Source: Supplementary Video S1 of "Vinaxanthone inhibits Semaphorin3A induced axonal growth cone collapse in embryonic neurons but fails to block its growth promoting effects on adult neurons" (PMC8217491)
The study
The authors culture isolated mouse sensory neurons, embryonic (dorsal root ganglion) and adult (trigeminal ganglion), and test how Vinaxanthone, a small molecule described as an inhibitor of the guidance protein Semaphorin3A (Sema3A), affects their neurites with and without Sema3A or nerve growth factor (NGF).

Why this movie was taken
It is the Vinaxanthone-only condition of a growth cone assay, with no Sema3A added. Dorsal root ganglion neurons from E15 C57BL/6 mouse embryos were plated on laminin/poly-D-lysine glass and given 50 ng/mL NGF for about 24 h to induce neurites; Vinaxanthone was then added at 0.1 µg/mL. Single greyscale panel that looks like transmitted light, with no fluorescent marker described for these cells. The methods give one image every 20 min for 6 h; this file has 16 frames, with no clock or scale bar visible in the frames seen, so its exact time span is unsure. An arrow mentioned for the figure is not visible in the frames seen.

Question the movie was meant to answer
What do the neurites and their growth cones do over several hours after Vinaxanthone is added to NGF-treated embryonic neurons?

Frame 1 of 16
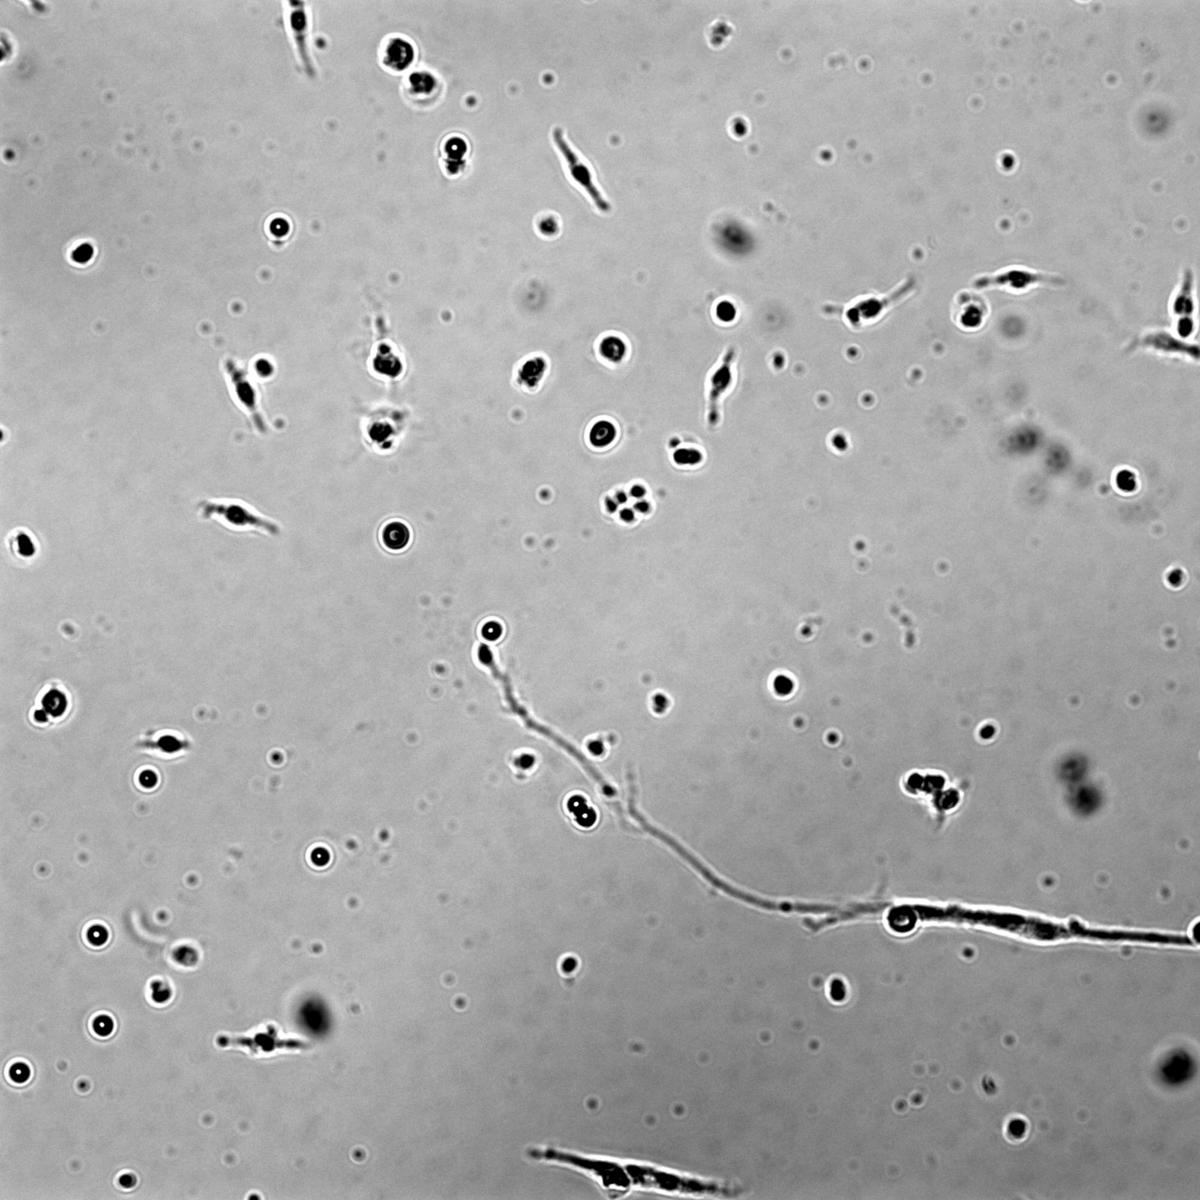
A sensory axon from an embryonic dorsal root ganglion neuron is growing across laminin, its cell body apparently outside the field. NGF acts through TrkA to sustain such neurons and promote outgrowth, while integrins grip the laminin. At the tip, the growth cone extends by polymerizing actin and advancing microtubules, and it retracts when actomyosin contraction wins. Sema3A, acting through neuropilin-1 and plexin-A, normally tips that balance toward collapse. None was added here, so the movie asks whether Vinaxanthone by itself harms, spares or promotes growth; any benefit could come from blocking Sema3A made by the cultured cells or from another target.

The axon is already long, as expected after a day in NGF. It runs as a thick cable, probably a bundle or an axon with a glial cell lying along it, then thins into a distal process with a few fine side branches. Its far end is a compact, dense swelling beside a round cell, with no broad fan-shaped lamella resolved. That could be a streamlined or paused growth cone, or a small cell sitting on the tip; one frame cannot tell. The scattered bipolar spindle cells are probably Schwann-lineage cells, and many of the round, refractile bodies are probably dead or unattached cells.

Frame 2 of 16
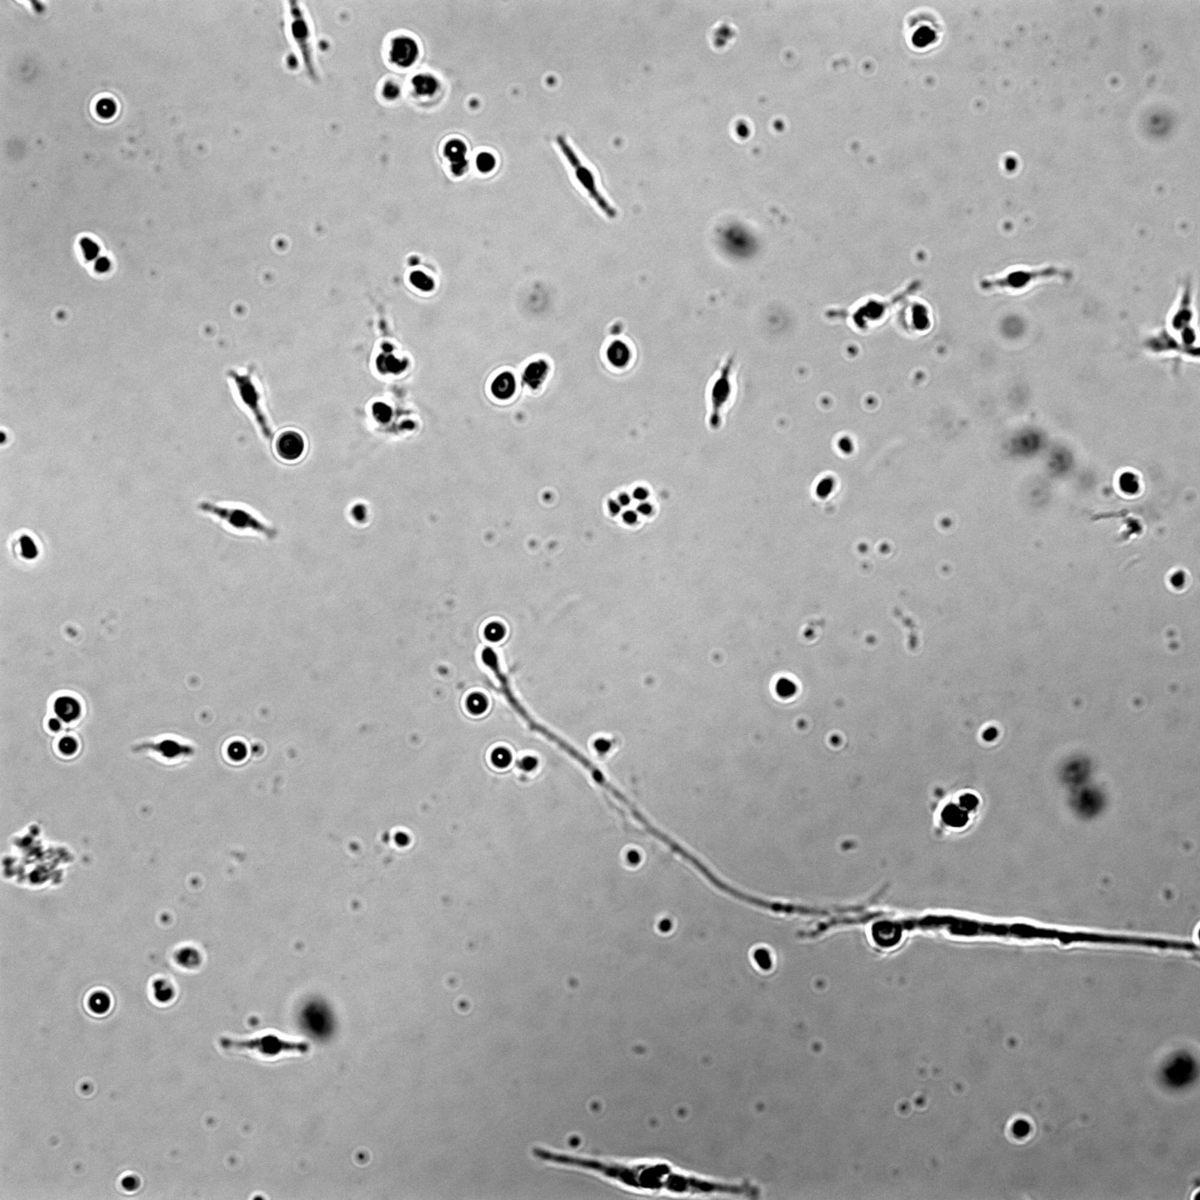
The axon holds its length over this interval but remodels along its shaft. The dense terminal swelling stays beside the same round cell, moving only with the slight drift of the field, so it has neither advanced nor collapsed. Just behind it, the kinked distal shaft has become smoother and straighter, which suggests axial tension, probably from actomyosin pulling against the laminin-anchored tip. From this straightened stretch a short spur now leaves the shaft, probably a new actin-driven sprout.

The fine side branch midway along the distal axon no longer stands out. It has retracted or, since a thin strand now runs beside the shaft there, folded against it. A dense varicosity nearby lies slightly closer to the tip, consistent with an organelle packet carried by kinesin, although a sliding shaft or a small passenger cell could look similar. The thick proximal cable has changed contour, which fits a glial cell moving along it.

Many round bodies have changed position while the spindle cells stay attached, supporting the view that many are loose. One interval cannot assign any of this to Vinaxanthone.

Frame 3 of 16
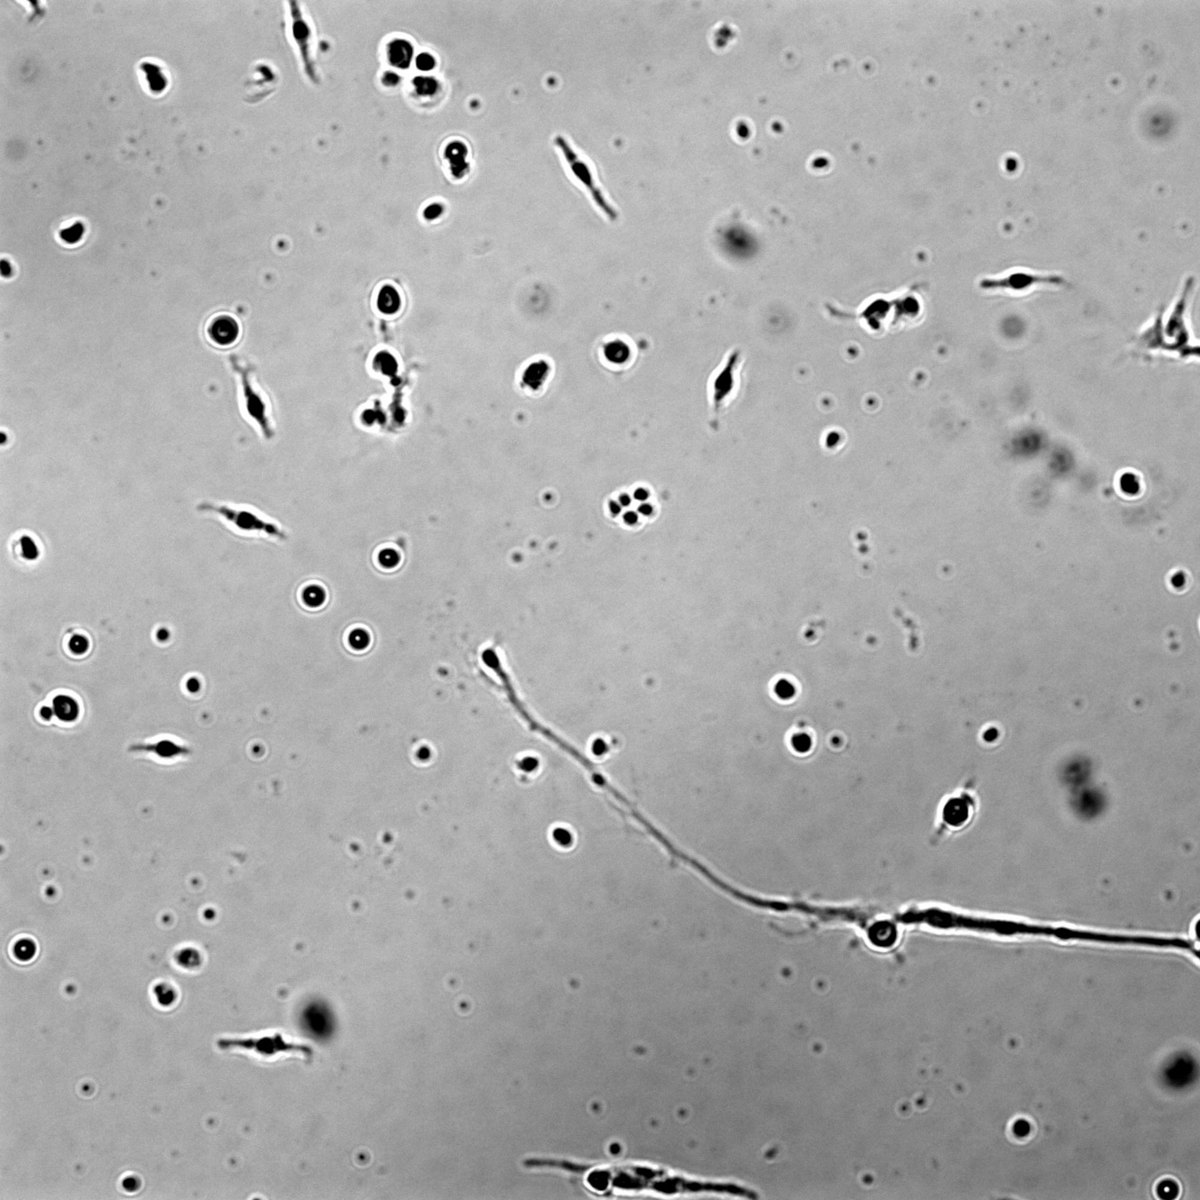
The axon's dense end stays put without collapsing while a thin process starts to creep up beside it. The round cell next to it has floated away, yet the swelling remains in place on the shaft, so it belongs to the axon or to a small cell firmly attached there. It could still be a paused, compact growth cone held by laminin adhesions. Along its flank, the short spur seen before has become a thin strand lying against the swelling, so protrusion continues here, probably by actin assembly.

Farther back, the two fine branches where the axon meets the thick cable have largely disappeared, retracted or folded against the shaft. Such side sprouts are typically actin-rich and short-lived unless microtubules invade them. The varicosity noted earlier has barely moved, which weakens the case for kinesin transport. A dense bulge in the cable now lies nearer its distal end, supporting a glial cell gliding along the axon.

Spindle cells are motile too: one, in the field beyond the axon tip, has shifted its cell body toward its opposite end, probably by actomyosin-driven translocation. These cells therefore remain active in Vinaxanthone.

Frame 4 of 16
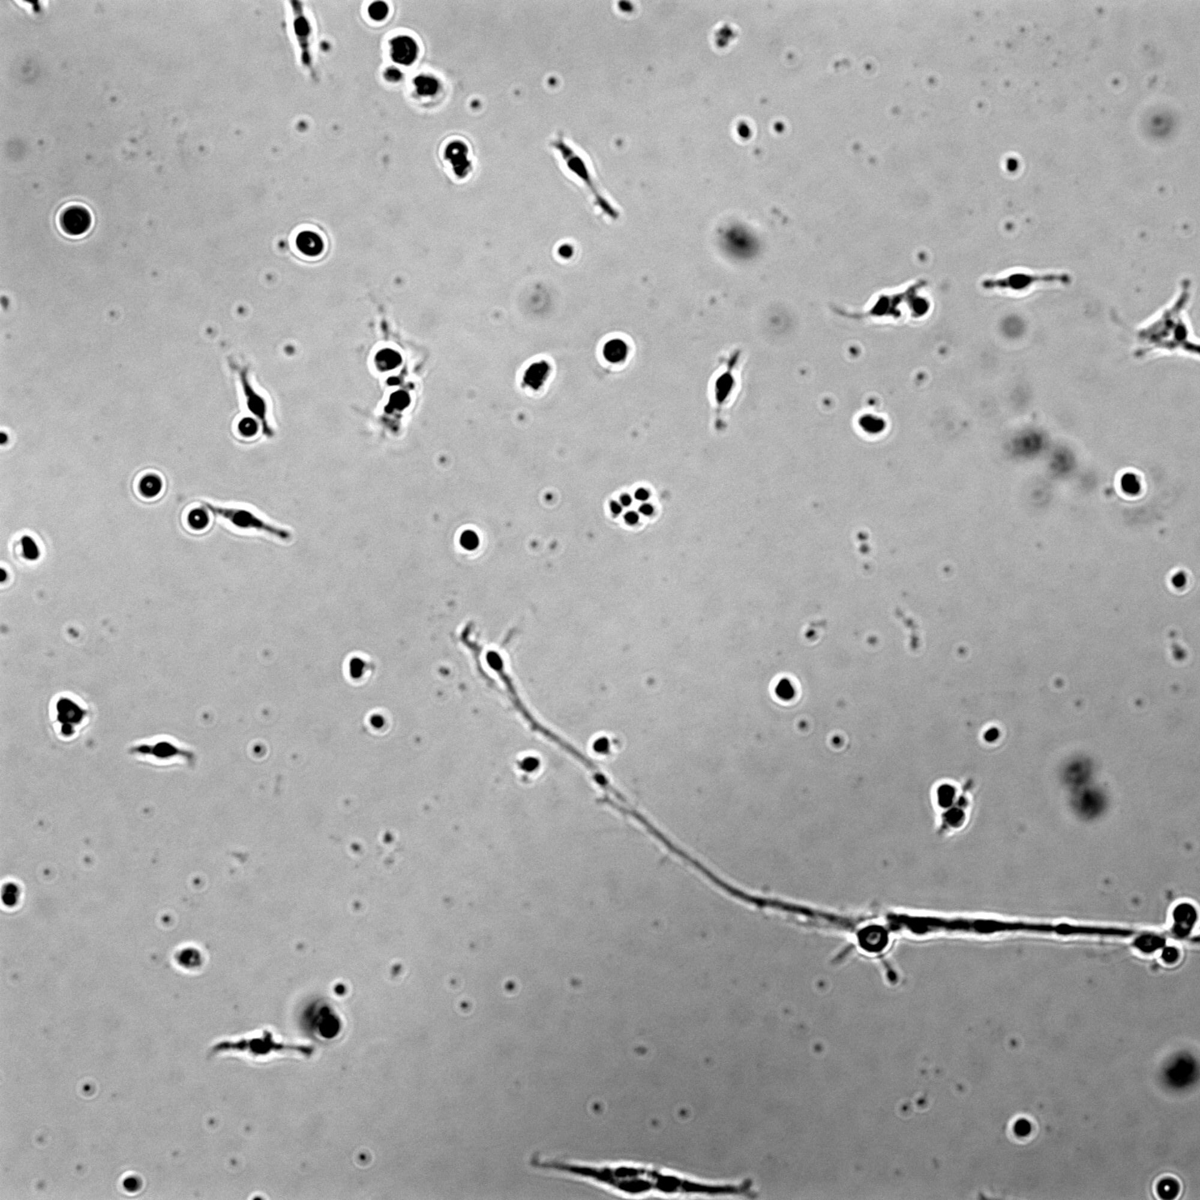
The axon's front pushes past its dense swelling. The thin process beside the swelling now extends beyond it and ends in a small knobbed tip, while a finer sprout projects from the swelling's other side. The swelling itself has hardly moved, so the reading of it as a paused, compact growth cone is weakened. It may be a small glial cell body riding on the axon or a varicosity, and the leading process could belong to either axon or glia. If axonal, actin-driven protrusions have gripped the laminin and microtubules are probably following to stabilize one of them; the fine sprout is likely exploratory.

At the junction with the thick cable, two short processes now splay beside the round cell. They could be new collateral sprouts or that cell's own extensions.

Protrusion therefore continues in Vinaxanthone, with no collapse. Without a control, the advance could equally reflect NGF-driven stop-and-go growth.

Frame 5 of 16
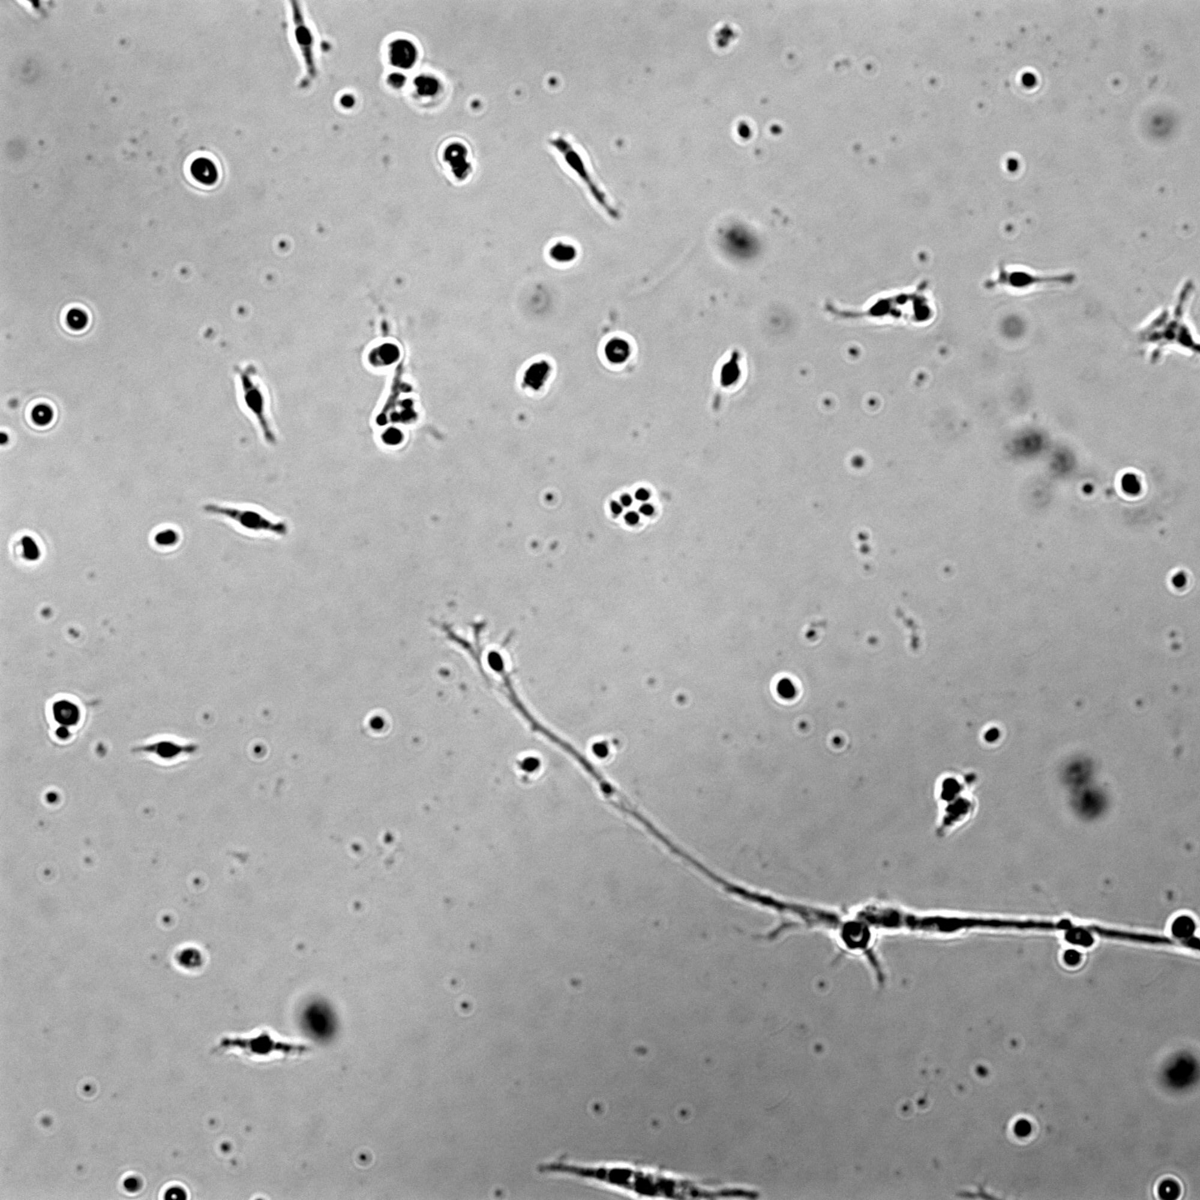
The leading process splits at its front: the single knobbed tip has become two short branches, one reaching slightly farther than the old tip and the other ending in a small splayed foot. The growth front is probably sampling laminin through competing actin protrusions, with microtubules likely to favour one later. The dense swelling stays put with its side sprout still present, so it is clearly not the leading edge, though whether this front is axonal or glial remains open.

The shaft just distal to the thick cable also becomes active. It sends out a new, forked process, and its denser stretch now reaches farther toward the tip. This could be a collateral branch, a second axon following the first, or a glial leading edge. The round cell at the junction moves distally with a longer process beside it, which favours a motile cell there. The varicosity has slipped slightly back toward the cable, further weakening steady kinesin transport.

Growth remains exploratory in Vinaxanthone, with small net advance.

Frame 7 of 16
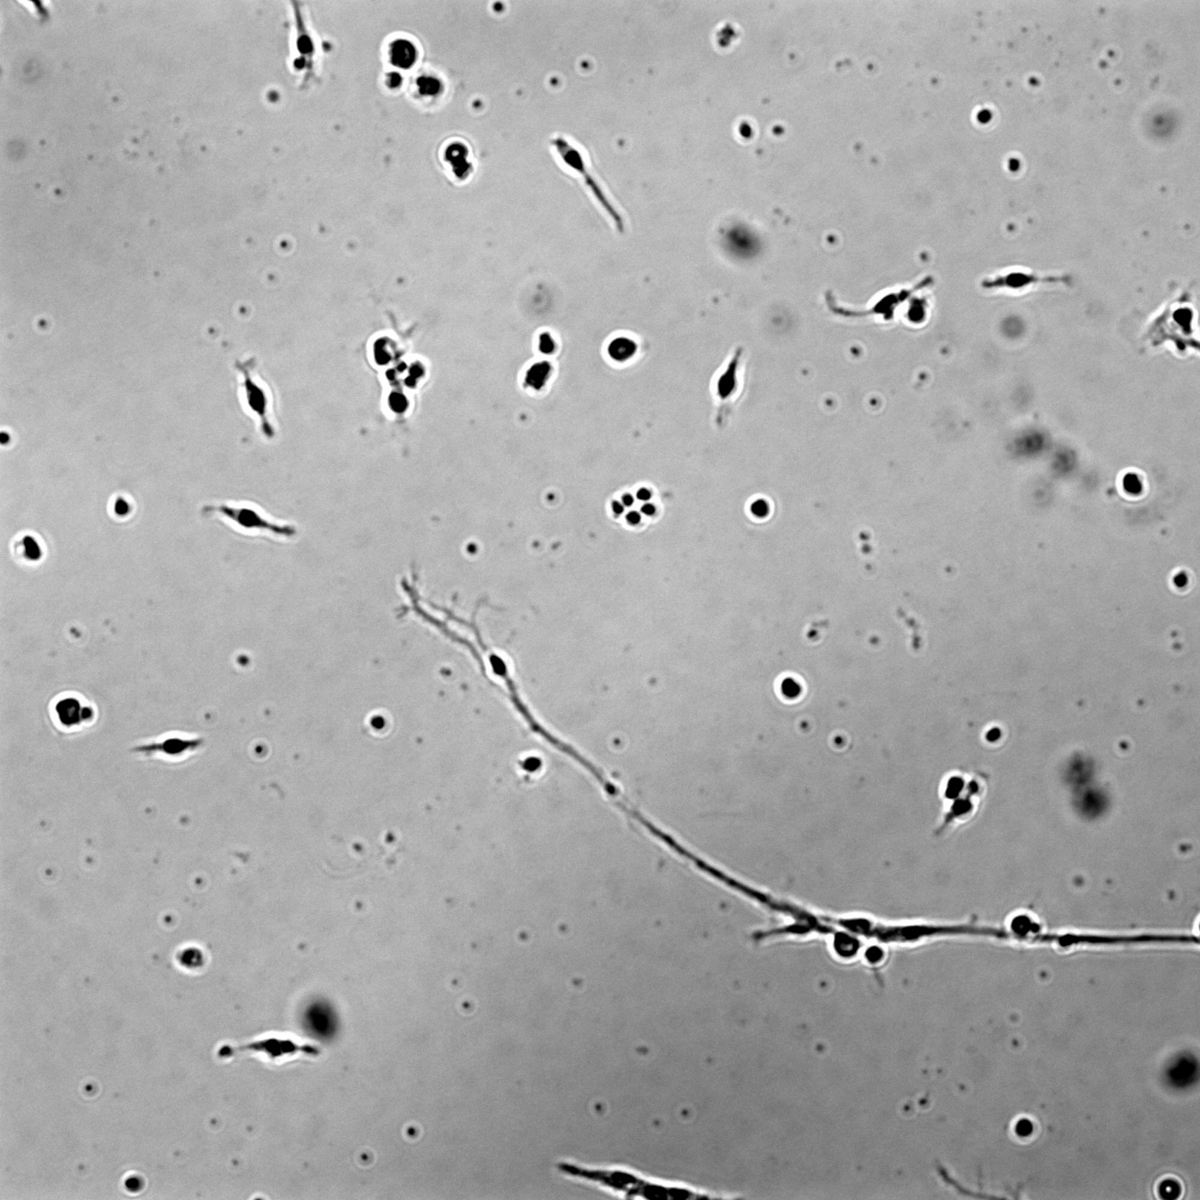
The axon's growth front breaks into clear advance, and a second strand follows the first. The longer of the two competing branches lengthens into a straight process, gaining most of its distance in the first half of the interval, then slows and splays into several fine, filopodium-like tips. This fits a cycle in which actin protrusions grip laminin, microtubules probably follow to consolidate the leader, and the front then spreads to sample again. The shorter branch forks early; one fork then runs beside the leader almost to its front, more than doubling the branch's length, while the other stays a fine twig. The leader has therefore not suppressed its rival, whereas the swelling's own side sprout fades without lengthening. The swelling stays in place, so its own translocation does not drive the advance; an axonal front is now more likely.

At the junction, the forked process first straightens and lengthens, then thickens into a dense stub with little further gain. That could be a following axon or a glial cell. The opposite process beside the round cell lengthens, then thins and shortens.

Near the field's edge, a second finely branched process grows into view, possibly another axon. Outgrowth thus proceeds in Vinaxanthone, but NGF alone could sustain it.

